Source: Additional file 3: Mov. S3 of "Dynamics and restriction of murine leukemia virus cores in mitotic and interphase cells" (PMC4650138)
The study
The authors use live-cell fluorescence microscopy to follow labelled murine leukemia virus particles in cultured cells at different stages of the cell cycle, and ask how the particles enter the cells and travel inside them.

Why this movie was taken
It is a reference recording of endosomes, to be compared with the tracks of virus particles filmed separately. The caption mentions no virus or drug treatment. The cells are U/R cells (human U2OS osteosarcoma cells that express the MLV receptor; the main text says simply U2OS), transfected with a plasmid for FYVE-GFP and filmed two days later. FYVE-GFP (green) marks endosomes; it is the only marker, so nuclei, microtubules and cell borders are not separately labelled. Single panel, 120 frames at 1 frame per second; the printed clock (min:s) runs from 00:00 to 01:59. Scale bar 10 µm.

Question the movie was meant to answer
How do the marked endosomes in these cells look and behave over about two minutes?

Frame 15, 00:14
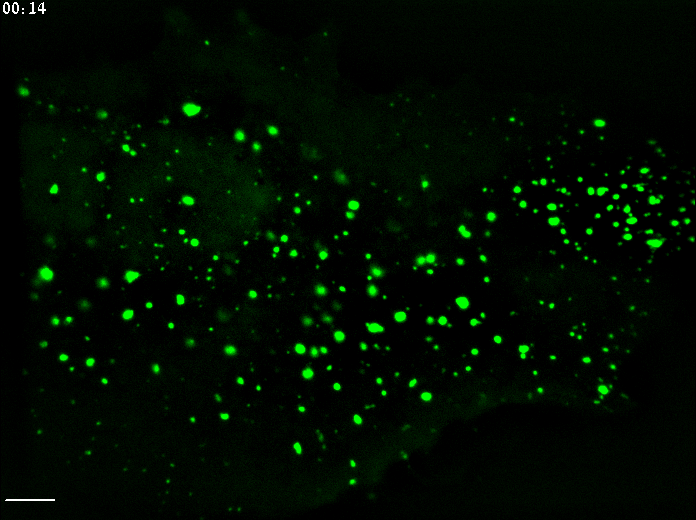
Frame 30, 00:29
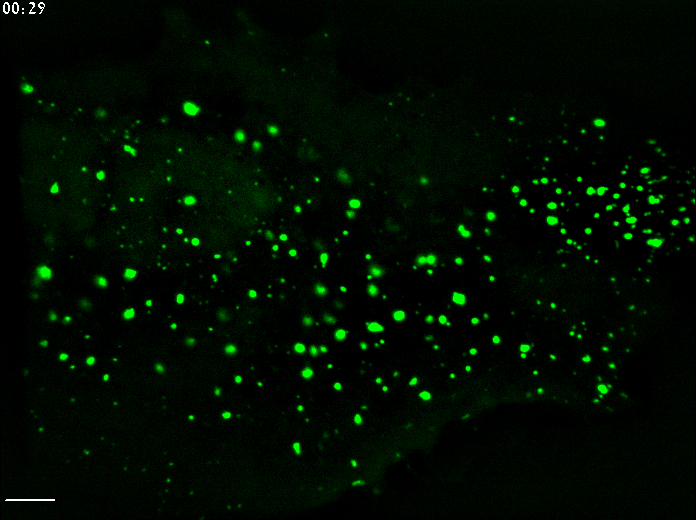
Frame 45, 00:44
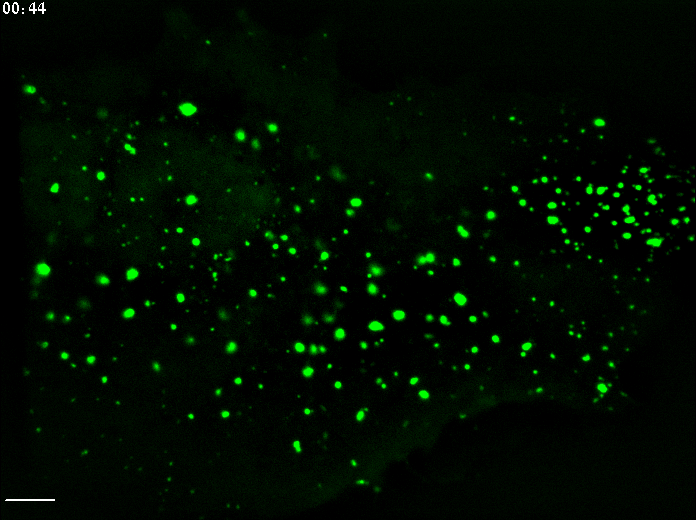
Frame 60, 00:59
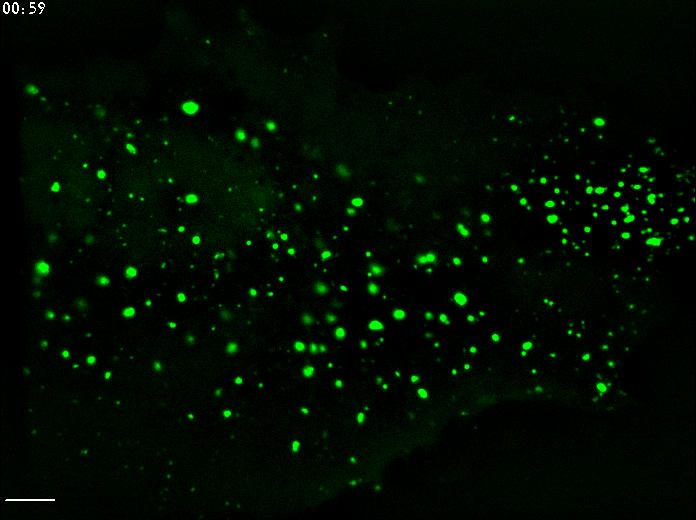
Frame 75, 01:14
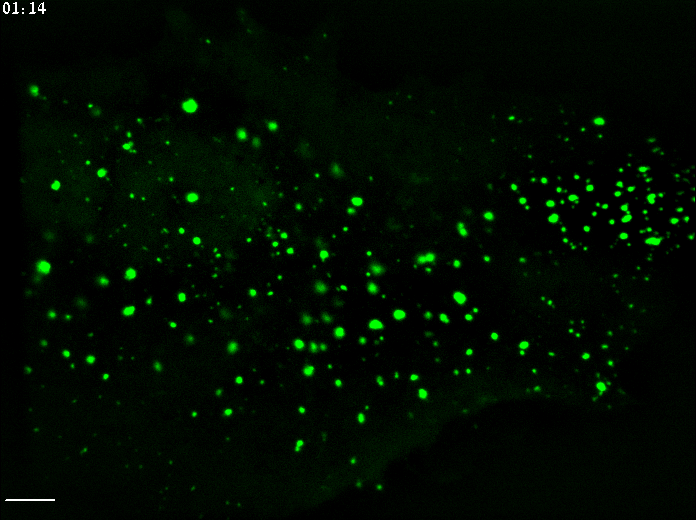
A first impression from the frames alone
A neighbouring endosome is displaced as another departs, then slowly returns, like elastic recoil. Frames: between about 00:30 and 00:40 the upper endosome shifts roughly 1.5-2 µm in the same direction as the departing runner. It then returns almost to its old position over about 15-20 s, slowing as it goes. The runner leaves during the same interval and passes within a few µm. The notes list the run and the later opposite creep separately and do not link them. Established: microtubules and ER can transmit force between organelles, and cytoplasm behaves viscoelastically. Inference: a shared microtubule bent or slid, or a tether was pulled and let go, so the slow 'creep' may be passive relaxation rather than weak motor hauling.

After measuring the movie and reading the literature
Endosome jumps before its neighbour, then creeps back
In one event, a small endosome jumped about 1.7 micrometres and crept back over about 18 seconds, but most of its jump came before the neighbour's main run, so a pull by that departing neighbour is unlikely and elastic recoil is not shown.

Endosomes are carried along microtubules by opposing motors, so short trips and reversals are expected. The first reader proposed something more mechanical: one endosome departs, drags its neighbour, and the neighbour relaxes back like released elastic. No microtubule or tether is labelled, so the cause cannot be tested here; what can be tested is timing, shape and repetition.

The neighbour's movement is real, once. It sat at x = 97.4 µm in frames 28-34, moved to 99.1 µm by frame 38 and was back at 97.3 µm by about frame 60. Its largest steps, 0.64 and 0.71 µm, exceed any quiet step, and both edges of the blob move.

The proposed order is not supported. By frame 36 the upper endosome had made 1.37 of its 1.85 µm shift and the runner only 0.37 µm; half-displacement falls at frames 36 and 40. The paths diverge by about 40 degrees and most tracked neighbours hardly moved. One fact cuts the other way: the runner made an isolated 0.74 µm hop at frames 29-30, before the fast jump, although the upper was already creeping.

The return does not identify its mechanism. The first five seconds slow down, as recoil would; afterwards speed is roughly 0.1 µm/s. Exponential and line tie over the return itself, and a ramp that stops fits best with the plateau included.

As for repetition, 12 go-and-return excursions occur on 10 of 224 bright tracks; 2 of 12, including this one, lie near a tracked run, against 0.55 expected (p = 0.06). Of 39 neighbours 2-4 µm from 25 runs, 3 shifted more than 1 µm along the run (p = 0.043), but without the event that prompted the test it is 2 of 37 (p = 0.20), and the mean shows no drag. Those two moved with or after the run and did not return. A weak link is therefore not excluded, but the sequence itself was seen once.

I infer an independent excursion and reversal, about 60% likely. The tempting tug-of-war sign, elongation before reversal (PMC10662051), holds for this endosome but for only 5 of 12 excursions, so it is not used as evidence. True tethered-endosome recoil is slow out and fast back (PMC4674899), unlike this event. A shared moving microtubule remains the main rival: both endosomes turn back at frames 42-44, yet 20% of time shifts correlate as well.

Short excursions of early endosomes are known (PMC3167862). The source-paper passages and figures examined mention only two motility classes and velocities. What is left is one unexplained coincidence.

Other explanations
1. Departing runner pulls a tether or shared microtubule and the neighbour recoils (first reader): about 7%. For: same general direction and time; the hop at frames 29-30; slowing in the first 5 s of return. Against: most of the jump precedes the main run, paths about 40 degrees apart, the upper keeps returning while the runner goes forward again from frame 50.
2. Common cause, such as one microtubule or bundle sliding or bending under both, then relaxing: about 20%. For: joint turn-back at frames 42-44, runner slips back about 1 µm with shrinking steps (0.29, 0.26, 0.17, 0.19, 0.04). Against: velocity correlation over frames 34-50 is 0.15, equalled or exceeded by 20% of time shifts; no microtubule marker.
3. The upper's movement triggers the runner: about 6%. For: upper leads by 1-2 s; correlation rises to 0.57 if the runner is delayed 5 s, the best of a scanned set. Against: one event chosen after looking.
4. Drift, focus, saturation or rotation: about 4%. Drift residual 0.05-0.06 px; both edges move; rotation may add up to about 0.4 µm.
5. Local flow: about 3%. Most neighbours still.

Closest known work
Nearest for the phenomenon: PMC3167862 (opened, passages): GFP-Rab5 early endosomes show short-range movements, rests and occasional reversals. Same: short saltatory excursions of early endosomes. Differs: no neighbour link found in the passages read. What is left as new: only this one coincidence of two endosomes, with no shown cause.
PMC10662051 (opened, passages): dynein/kinesin-3 vesicles pause, elongate and reverse without regulators. Reversal is similar; elongation does not generalise here (5 of 12).
PMC4674899 (opened, passages): laser-tethered axonal endosomes stall gradually then jump back elastically. Differs: single endosome, slow out and fast back, unlike the fast out and slow back here.
PMC3069964 (opened, passages): spring-like melanosome-microtubule link measured perpendicular to the track.
PMC13680970 (opened, passages): indirect organelle effects in plant cells, actin/myosin based.
PMC13015778 (opened, one reference passage only) cites Kulic et al. 2008 on microtubule movement in organelle transport; that paper (PMC2481308) was not readable, so it is a lead only.
PMC4895713 (not opened, abstract only): endosome motility enhances organelle diffusion in a fungus.

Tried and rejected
Whole-track pair correlation: 0.04-0.06, within the range of all pairs at 4-6 µm. First neighbour-shift null was badly sampled (one bin NaN) and was replaced. The a check count of 0 of 12 excursions near a run was too low, and a check gave 1 of 12, because of narrow windows; corrected to 2 of 12, null mean 0.55, p=0.06. Elongation before reversal: 5 of 12, rejected as general support. Exponential returns: 1 of 9. Lag of the two other shifted neighbours: half-time 3 s and 1 s after the run, versus 4 s before in the focal pair, so no common timing. Pair lag scan peak 0.57 at 5 s, not significant as a scanned single event. Mov. S1 not tracked (0.4 fps).

